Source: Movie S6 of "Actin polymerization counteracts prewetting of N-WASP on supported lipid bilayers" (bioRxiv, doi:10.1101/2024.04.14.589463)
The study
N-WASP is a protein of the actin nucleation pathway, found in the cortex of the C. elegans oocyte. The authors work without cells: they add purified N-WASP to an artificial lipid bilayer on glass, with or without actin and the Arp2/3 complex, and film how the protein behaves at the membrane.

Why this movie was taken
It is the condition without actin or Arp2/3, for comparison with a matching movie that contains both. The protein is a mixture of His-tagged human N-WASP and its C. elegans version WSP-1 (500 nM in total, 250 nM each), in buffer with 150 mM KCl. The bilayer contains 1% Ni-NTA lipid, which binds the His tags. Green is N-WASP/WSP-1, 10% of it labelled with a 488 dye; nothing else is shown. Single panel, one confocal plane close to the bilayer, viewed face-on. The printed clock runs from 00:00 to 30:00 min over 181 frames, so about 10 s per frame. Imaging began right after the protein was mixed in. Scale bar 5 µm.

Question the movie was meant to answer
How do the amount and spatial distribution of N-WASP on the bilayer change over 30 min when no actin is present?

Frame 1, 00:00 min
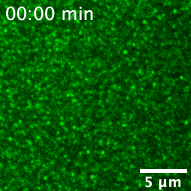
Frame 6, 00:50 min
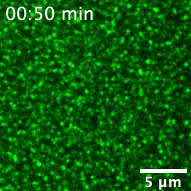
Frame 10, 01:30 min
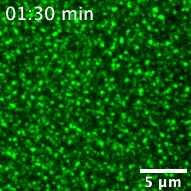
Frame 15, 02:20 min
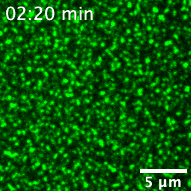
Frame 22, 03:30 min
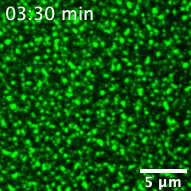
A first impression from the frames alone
N-WASP/WSP-1 clusters emerge without actin by intensifying at early-set sites, with only modest later coarsening. Seen: a grainy haze with faint puncta at 00:00 becomes discrete clusters by 00:50. Later changes are mostly rising contrast at recognisable sites, with a modest increase in size and spacing to about 09:30. Established: actin and Arp2/3 are absent, so filaments cannot gather the protein, and His tags on Ni-NTA lipid confine it to two dimensions. Inference: early amplification at near-fixed spacing, then a stall, suits either a condensation instability that gels early or a fixed pattern of nucleation sites in the bilayer. Continued droplet ripening should keep increasing the spacing and remove small clusters. Neither explanation is proven, and a shift in focus or falling solution background could exaggerate the first step.

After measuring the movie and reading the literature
Actin-free N-WASP clusters appear early, then barely change
In one film without actin, N-WASP protein on an artificial membrane is already forming sub-micrometre clusters in the first frame; they sharpen for about ten minutes as the layer between them thins, then hardly move or grow, a time course the authors largely plot themselves.

What could not be tested comes first. The mixture was filmed without actin in one field available here; no bleaching of the mixture, inert tagged protein or replicate film was found. The cause of the stall is therefore inference.

The first reader saw haze become puncta that intensify at early-set sites and then stall, and suggested an instability that gels or a fixed template. The pixels support the outline. Contrast rises from a CV of 0.33 to 0.74 by 9:30 and levels off. Frame 1 already resembles the later field (0.55 after noise correction), and neither defocus nor a finished pattern under haze reproduces it. After 9:30 the field is nearly frozen.

'Early-set sites' is only half right. Of 323 early peaks, 49% survive nearby against 15% by chance, and 42% of 274 final peaks had no early partner. Sites switch on at different times (243 sites), which favours nucleation, growth and some loss over one fixed template.

The film cannot show amount: its mean is constant throughout, so it was normalised. The paper's own curve rises for about a minute and then declines, and its histogram is split from time zero (Fig. S13a). With falling troughs and rising sites, most of the contrast gain looks like redistribution from the dilute layer, and condensation was under way when filming began.

Compared at equal contrast, the mixture starts finer than human N-WASP at 500 nM (half-width 0.195 versus 0.278 um) and widens 1.23-fold versus 1.37-fold, with overlapping quadrant ranges. Human N-WASP at 500 nM itself nearly stops widening once adsorption ends. So the stall may reflect an ended supply as much as a stiff condensed phase. Slow diffusion of WSP-1 in droplets and poor recovery of human surface condensates (Fig. S9) favour stiffness. Large WSP-1 condensates at 250-500 nM (Figs. 1d, S3d), a marked WSP-1 fusion (Fig. S3b) and fine patterns in both 100 nM films speak against WSP-1 simply pinning size. Another recording captioned as the same mixture without actin is much sparser (Fig. S15b).

The main result is in the paper: CV rising to a plateau (Fig. S14c), straight kymograph lines and a maintained split (Fig. 3a,c). The nearest other paper opened, on nephrin/Nck/N-WASP clusters (PMC4238058), reports moving, coalescing clusters. What remains is a persistence measurement from one field. The finding is real, largely ordinary and already plotted.

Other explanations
1. Fixed nucleation template in bilayer or glass, 15%. For: early site correlation above chance; frozen positions. Against: half of early peaks do not persist, 42% of late ones are new, staggered onset; bilayers checked by FRAP per well and lipid recovers. The deciding control, an inert His-tagged protein, was not found.

2. Instability versus nucleation and growth: the film misses the start. Staggered onset favours nucleation, about 65:35. The 0.65 um correlation minimum is not evidence of a selected wavelength, because it also appears in S2 and S5-100.

3. Pre-formed clusters landing from solution, 10-15%. For: some abrupt site rises. Against: WSP-1 is 250 nM, below its 500 nM bulk saturation; mean does not rise after 1 min.

4. Adsorbed amount, not stiffness, sets the pattern (overlaps with (b)), 40%. For: both 100 nM single-protein films stay fine; WSP-1 100 nM becomes labyrinthine when Ni-NTA is raised from 1 to 2% (Fig. S3a). Against: the mixture is nominally 500 nM, though true adsorbed amount is unknown.

5. Focus, haze or display scaling as cause of the rise: under 5%.

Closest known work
Nearest: PMC11648614 (published version of the source; opened at passages). Same: the same film, maintained split, human variant less prone to hardening. What is left as new: only the site-persistence and stage-matched coarsening numbers for one field.

PMC4238058 (Banjade & Rosen 2014; opened at passages). Same: N-WASP-containing clusters on a bilayer before actin is added, phase separation with a sol-gel component; nucleation versus spinodal by density. Differs: needs p-nephrin and Nck; clusters move and coalesce over minutes.

PMC8811844 (FUS kinetic trapping; opening seen in a check, not opened): arrested coalescence, no membrane mentioned in that opening.

PMC9361016 (opening seen in a check, not opened): nephrin clusters and actin on bilayers.

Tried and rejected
- My first comparison (wavelength 1.10 to 1.60 um versus 0.91 to 1.07 um) was not matched for stage. Matching by modulation shrank the contrast, so the claim that WSP-1 pins the mixture was lowered.
- Raw intensity from shot-noise slope: failed its control, slope varied several-fold within S5. Fig. S13a used instead.
- Power-spectrum peak as spacing: unstable early because of uneven illumination (4.64 um).
- Otsu component area early: driven by haze and shading.
- S5 early-frame correlations: low reliability and a shift search; not used to rank films. The cross-movie fixed-pattern check was cut from the output and is not claimed.
- S5 scale-bar length: the automated check hit the panel border, so equal pixel size with S6 is taken from equal panel width (191 px) and the similar bar in a check.
- Defocus and fixed pattern under haze: rejected.

